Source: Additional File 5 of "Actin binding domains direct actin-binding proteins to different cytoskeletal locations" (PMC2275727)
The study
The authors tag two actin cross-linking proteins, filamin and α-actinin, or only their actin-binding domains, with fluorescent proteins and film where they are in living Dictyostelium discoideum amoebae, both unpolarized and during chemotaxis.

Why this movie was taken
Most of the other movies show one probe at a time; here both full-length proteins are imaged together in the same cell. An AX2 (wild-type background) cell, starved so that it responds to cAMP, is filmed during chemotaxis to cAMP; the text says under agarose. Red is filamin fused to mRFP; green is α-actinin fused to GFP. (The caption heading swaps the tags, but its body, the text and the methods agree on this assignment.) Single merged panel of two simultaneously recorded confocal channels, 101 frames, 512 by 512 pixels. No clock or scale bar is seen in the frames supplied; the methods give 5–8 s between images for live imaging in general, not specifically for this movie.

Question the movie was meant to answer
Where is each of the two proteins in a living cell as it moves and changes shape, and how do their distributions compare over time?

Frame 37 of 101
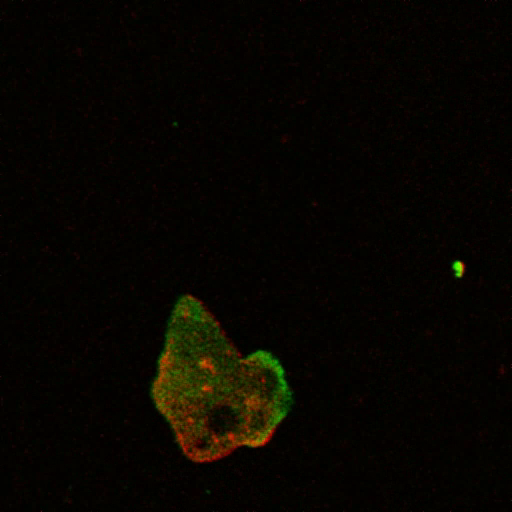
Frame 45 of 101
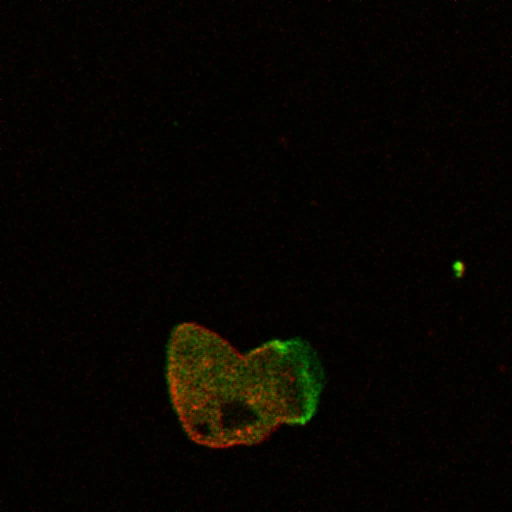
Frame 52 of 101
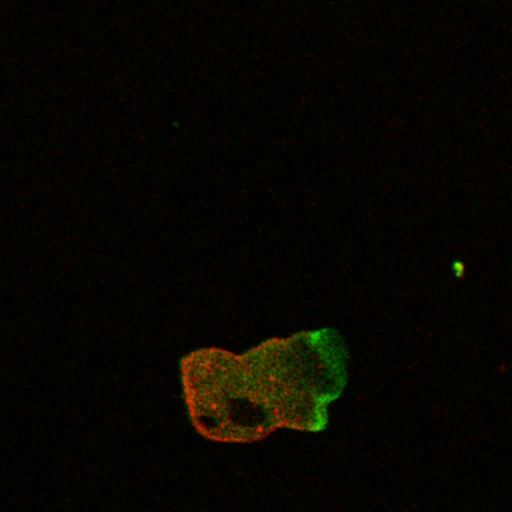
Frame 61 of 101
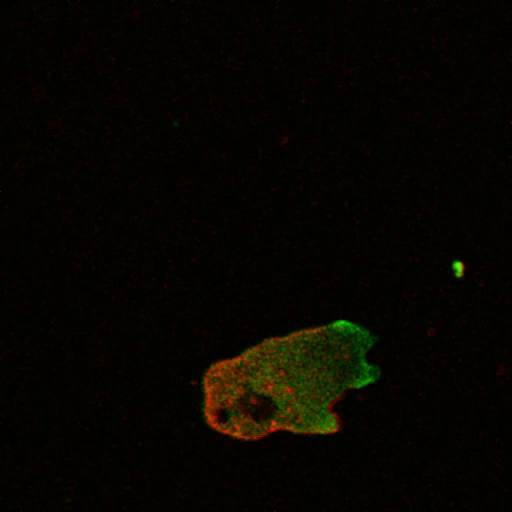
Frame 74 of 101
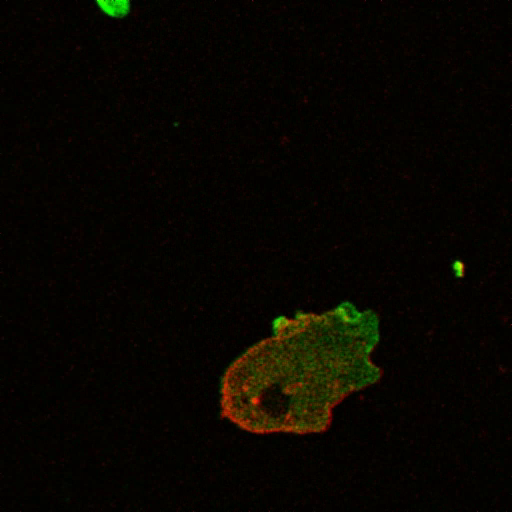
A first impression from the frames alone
Cortex switches from α-actinin-rich through mixed to filamin-rich almost in place. Frames show the α-actinin shoulder patch staying put as the front passes it, overlapping with filamin, and becoming filamin rim. The stopped small lobe repeats the order: a bright α-actinin cap at frame 57, mixed at frame 60, filamin-rimmed by frames 63–66. A fixed front/rear map would not need each patch to pass through both states. Inference: cross-linkers exchange on ageing actin, or the actin itself is replaced by a network of different geometry.

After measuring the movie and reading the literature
Two edge spots gain filamin before losing α-actinin
At two places on the edge of one crawling amoeba, the actin-linking protein filamin built up while a second linker, α-actinin, was still abundant, and α-actinin then faded, so each spot passed through a mixed state; elsewhere on the same cell this order was not the rule.

What cannot be tested comes first: with no actin probe, no bleaching and one two-colour cell, this movie cannot say whether linkers exchange on old filaments or the actin itself is replaced.

What is seen is a change in place. A crawling Dictyostelium cell keeps α-actinin in new protrusions and filamin in the resting cortex. At two named sites, in one cell, a patch passes from the first state through a mixed one to the second. The small lobe advances until frame 56, full of α-actinin. Filamin in its rim then climbs from 0.23 to 1.40 times cytoplasm by frame 59, while α-actinin is still 2.59 at frame 58 and drops to 1.05 only at frame 61. The upper shoulder repeats it more slowly, with half-changes at frames 46 and 51. The red image lies about 2 pixels to the right, but both lags survive five registration settings.

Several measurements count against a wider claim. Of 50 correlated tracks, filamin came first in 21, in the same frame in 2, later in 21, and not within the window in 6; 31 were filamin-rich soon after α-actinin fell. So the order is shown at two sites and is not a rule for the cell. Filamin does not wait for a full stop either: the lobe flanks and the shoulder had begun to fill while the edge still moved. It reaches the lobe flanks before the tip, and the shoulder from the rear forward. A moving front-rear boundary would give the same mixed stage, so the first reader's argument excludes only a fixed map. Advancing edge is also newly made edge, so age and arrest cannot be told apart.

I lean towards replacement. In the lobe, α-actinin fills the volume while filamin becomes mainly a rim. Source Figure 4 shows a new filamin cortex as a protrusion finishes, and Figure 10 shows α-actinin off the peripheral cortex without endogenous filamin, which weakens eviction by filamin. Strong overlap at the shoulder keeps exchange open.

The source paper already holds most of this biology: α-actinin on new actin, filamin on finished cortex, and possible displacement over time. Figure 9, the only figure of this experiment, describes the forming front, not this reverse hand-off. A review credits Shibata 2016 with filamin's domain relocating faster than cortical flow; that paper could not be opened. What is left as new is small: filamin on before α-actinin off, at two sites in one cell.

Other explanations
1. Linker exchange on the same ageing filaments (the authors raise displacement by a higher-affinity protein). For: filamin rises first and overlap is strong at both sites. Against: Fig 10 weakens competition as the reason for the map; 21 of 50 tracks show filamin later. Age and arrest cannot be separated here, since advancing edge is also newly made edge. About 25%.
2. Moving front/rear polarity map sweeping past the edge. For: shoulder switches rear-first, lobe fills flank-first, filamin rises before the edge has fully stopped, and filamin tracks low or negative velocity. Offset borders give the same mixed stage, so the first reader's argument excludes only a fixed map. Could also be the upstream trigger of the best explanation. About 20% as a sufficient account.
3. Filamin cortex sliding in from the side. For: flank-first arrival. Against: stationary lobe contour and α-actinin still 2.1-2.9 at the tip as filamin enters. No cortex marker, so not excluded. About 7%.
4. Artefact: channel offset (real, corrected; timing unchanged over five settings), bleed-through (filamin rises while green is flat or falling; bright neighbour green 166-205, red 36-38), focus or thickness (should move both channels together), codec distortion (affects the low-red baseline, not high red with high green). About 3%.

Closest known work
Nearest opened: PMC2275727, the source. Same: α-actinin on new actin, filamin on finished cortex, single-probe timing, displacement idea. Left as new: the two-colour order and overlap at 2 sites in 1 cell.
PMC7246755 (opened, passages): review saying the filamin actin-binding domain selects rear filaments and relocates faster than retrograde flow, citing Shibata et al 2016; no α-actinin timing in the passages read. Shibata 2016 itself was not found in two searches and not opened; it may already show a related switch.
PMC7688639 (opened, passages): mutated utrophin CH1-CH2 domains favour front or rear actin in neutrophils; not a timed switch.
PMC6449030 (opened, passages): talin B front, talin A rear in Dictyostelium; analogous pair, other proteins.
PMC8415421 (opened, passages): both linkers go to cortex transiently after shear; no patch order in the passages read.
PMC7725310 (opened, passages): pseudopod start/stop kinetics; no linker hand-off in the passages read.

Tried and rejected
General filamin-first rule: rejected, 21 first, 2 same frame, 21 later, 6 never of 50 correlated tracks. Stop as sole trigger: not supported, since lobe flanks and shoulder began to rise before arrest. Main front as proof that age or arrest is insufficient: withdrawn from my first version; filamin was low at the slow sampled frames (0.25 f67, 0.39 f71) but the front advanced again by f75 (0.95 px/frame) and filamin reached 0.95 by f95 once it stopped, and the contour window can drift. Whole-cell mask registration: too variable. State-transition counts: depend on forward or backward seeding (MF 28 vs 51, AL 6 vs 134), not used. Velocity/intensity lags at fixed contour index drift; not used for timing. Scripts in checks failed, and 14 stopped after f67; frame 101 is empty and excluded.

